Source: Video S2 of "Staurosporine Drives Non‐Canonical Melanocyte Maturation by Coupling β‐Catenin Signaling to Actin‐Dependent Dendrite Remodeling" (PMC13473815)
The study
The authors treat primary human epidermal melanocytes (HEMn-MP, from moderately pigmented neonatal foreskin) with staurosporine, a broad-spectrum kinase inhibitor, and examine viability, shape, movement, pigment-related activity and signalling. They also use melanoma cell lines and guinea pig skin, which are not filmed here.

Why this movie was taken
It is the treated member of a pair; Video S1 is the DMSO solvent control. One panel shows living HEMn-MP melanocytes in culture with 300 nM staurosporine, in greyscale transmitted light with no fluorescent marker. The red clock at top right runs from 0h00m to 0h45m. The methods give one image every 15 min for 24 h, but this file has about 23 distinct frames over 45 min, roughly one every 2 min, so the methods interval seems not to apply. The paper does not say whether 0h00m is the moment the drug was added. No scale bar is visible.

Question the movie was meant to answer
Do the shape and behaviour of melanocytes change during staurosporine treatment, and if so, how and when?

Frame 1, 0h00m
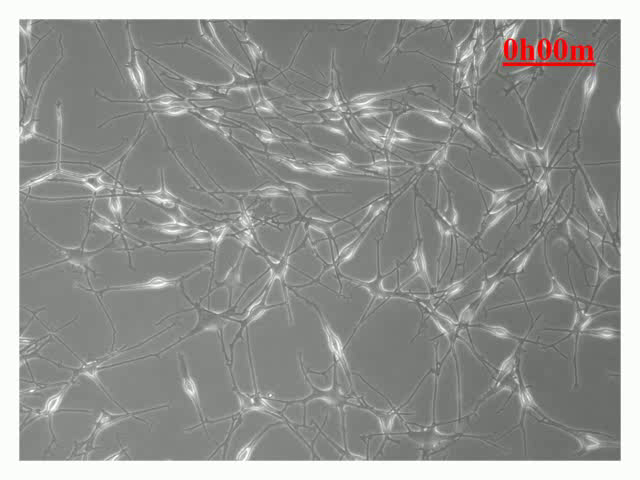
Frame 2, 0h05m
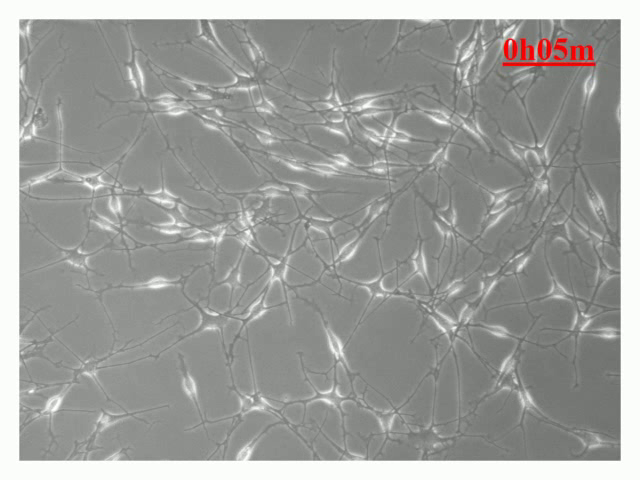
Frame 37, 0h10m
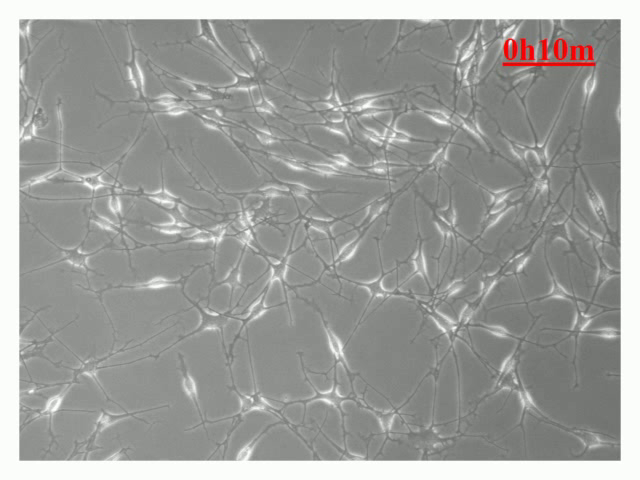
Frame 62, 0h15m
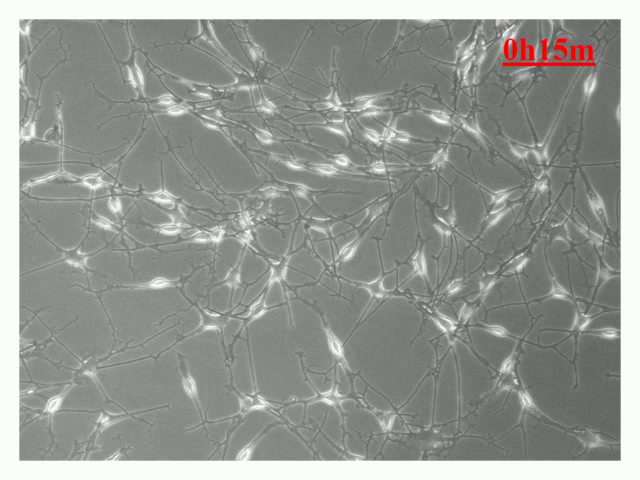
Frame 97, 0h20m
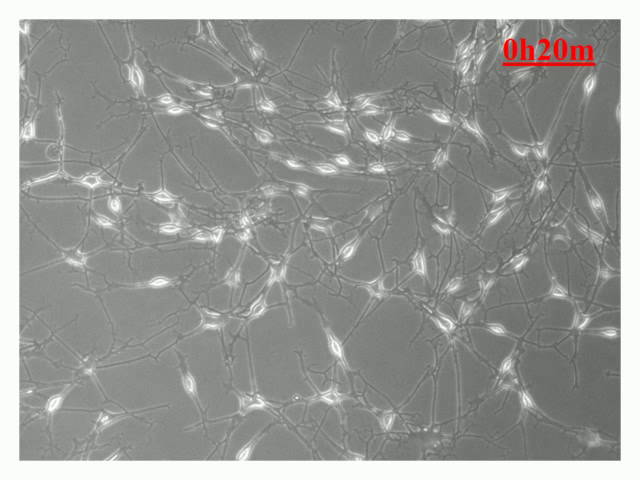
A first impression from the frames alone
Webs withdraw into smooth circular arcs while dendrites sag, so contractile tension may not simply be lost. Frames: dim webs between dendrites are replaced by bright, smoothly concave edges. By 0h25m-0h45m the three-armed cell and its neighbour border one rounded clear space, with arcs running between fixed dendrites. The left-hand fork goes slack and other dendrites kink over the same period. Established knowledge: in adherent cells, concave arcs between fixed points usually indicate an inward pull by cortex or membrane balanced by line tension along the edge. Inference: margin and dendrite shaft may respond differently. The margin may keep enough tension to retract once its adhesion or protrusion is lost, while some shafts lose tension. The notes' single cause, lower actomyosin tension, explains the sagging but not easily the inward arcs. Halo contrast changes with focus, so arc sharpness alone is weak evidence.

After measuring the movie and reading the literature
Cells' curved edges mostly predate the change
In staurosporine-treated pigment cells most of the smooth curved edges we could measure were already there in the first image and barely moved, untreated cells also form them, and only some arms bend.

Melanocytes are thin stars whose membrane spans the gaps between arms as inward-curving edges. The first reader proposed that under staurosporine webs withdraw to leave new circular arcs while dendrites sag, so the margin keeps tension that shafts lose.

What speaks against a simple dismissal comes first. A flat cell the reader did not name, near x 425, y 435, does replace dim web with rounded bright bays, still growing from 25 to 45 minutes. One bottom-centre arc steps outward 2.2 px in the first five minutes. And 11 of 15 treated arcs in the wider census could not be tracked well enough to judge.

For the cells that were named, the change is mostly not there. Of six measurable arcs in five treated cells, five move less than 2 px over 45 minutes; the three-armed cell's arc goes from 28.4 to 28.6 px and is concave in the first image. The tracker recovers an imposed 3-px withdrawal in four of four treated arcs. The round space between the three-armed cell and its neighbour is already bounded at frame 1. The bright look appears between 20 and 25 minutes, when cells and a floating particle change contrast together. I infer focus. The film holds only nine distinct images.

Nor are arcs or bays specific to the drug. DMSO cells have smooth arcs from the start, one web edge withdraws 5.9 px, and another cell forms rounded bays. The second staurosporine film shows arcs at its first image, then holes and branching.

Shaft bending is real in at least one dendrite. Deviation from straight rises from 0.14 to 1.20 px in the bottom-centre lower shaft; one clear and one doubtful of six treated shafts bend, against none of six in DMSO. The left fork kinks by eye beside debris. Kinks sit at branches, so lengthening or pull competes with slackening; these small numbers do not prove a drug effect.

The tension inference is untested. A persistent concave edge fits elastic or membrane line tension as well as myosin, and the paper has no live tension, myosin or adhesion data in the figures opened. It reports dendrite growth and lower RhoA at 24-48 h. Line tension at concave edges is described in epithelia (PMC10482382) and staurosporine's flat-to-branched conversion in other cells (PMC4684327).

Verdict: arcs and a few bent shafts exist, but mostly pre-existing or ordinary margins were read as new. Fixed-focus imaging with an actin marker in matched cells would settle it.

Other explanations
1) Margin keeps contractile tension while shafts lose it: about 10%. FOR: arcs persist and one lower-left arc tightens while the same cell's lower shaft bends. AGAINST: curvature gives no force; membrane or elastic line tension fits equally; 1 clear shaft of 6 bends.
2) Genuine drug-driven web withdrawal missed in most cells by focus, 5-min sampling and failed traces: about 20% for some cells. FOR: flat cell in S2, holes in S4 flat cells, +2.2 px arc. AGAINST: 5 of 6 arcs nearly still; DMSO web edges withdraw 5.9 px and 2.1 px, and a DMSO cell forms round bays.
3) Shaft bending is lengthening or branch pull and not slackening: about 50% against tension loss. FOR: kinks sit at side branches and branching is profuse. AGAINST: shape alone cannot decide.
4) Focus explains everything: about 5%; contradicted by the bottom-centre shaft and the flat cell, both changing from 25 to 45 min.
Rivals 2 and 3 can coexist with the best explanation.

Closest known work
PMC10482382 (opened by passages): nearest for arcs. Same: concave cell edges with line tension. Differs: epithelial colonies and a model, no staurosporine or melanocytes in passages read.
PMC4684327 (opened by passages): nearest for the drug. Same: 316 nM staurosporine makes flat cells process-bearing. Differs: 661W/RGC-5 cells, no minute-scale margins; M21 melanoma did not respond.
PMC13473815 (source, opened by passages): same cells, drug and films; 24-48 h endpoints.
PMC7432859, PMC6297255: search listings only, not opened.
Left as new: only a 45-min description of margins that mostly hold still and 1-2 of 6 shafts bending; no mechanism. Circular-arc theory for single adherent cells is a lead from memory; searches did not find it.

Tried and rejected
Brightest-peak tracking jumped between halos. A check windows leaked; its halo brightness was mixed (three-arm 46 to 42, bottom-centre 42 to 71), so brightness is not used. A check: 11 of 15 treated and 6 of 10 DMSO arcs failed quality at 0 or 45 min. Some overlays that passed (DMSO three-arm lower-right, late frames) may sit on either side of the halo; the DMSO low notch and c460 net values (+8.3, -1.7, -7.3) are mistracked and not used. A check: S4 lower-right, DMSO arc F late, neighbour left at 30, 40, 45 min rejected. A check DMSO shaft traces leaked; replaced by a check. Treated shafts c255 and star down-left hop between twin halo edges early. Whole-field focus score did not separate planes; halo inversion did so by eye.

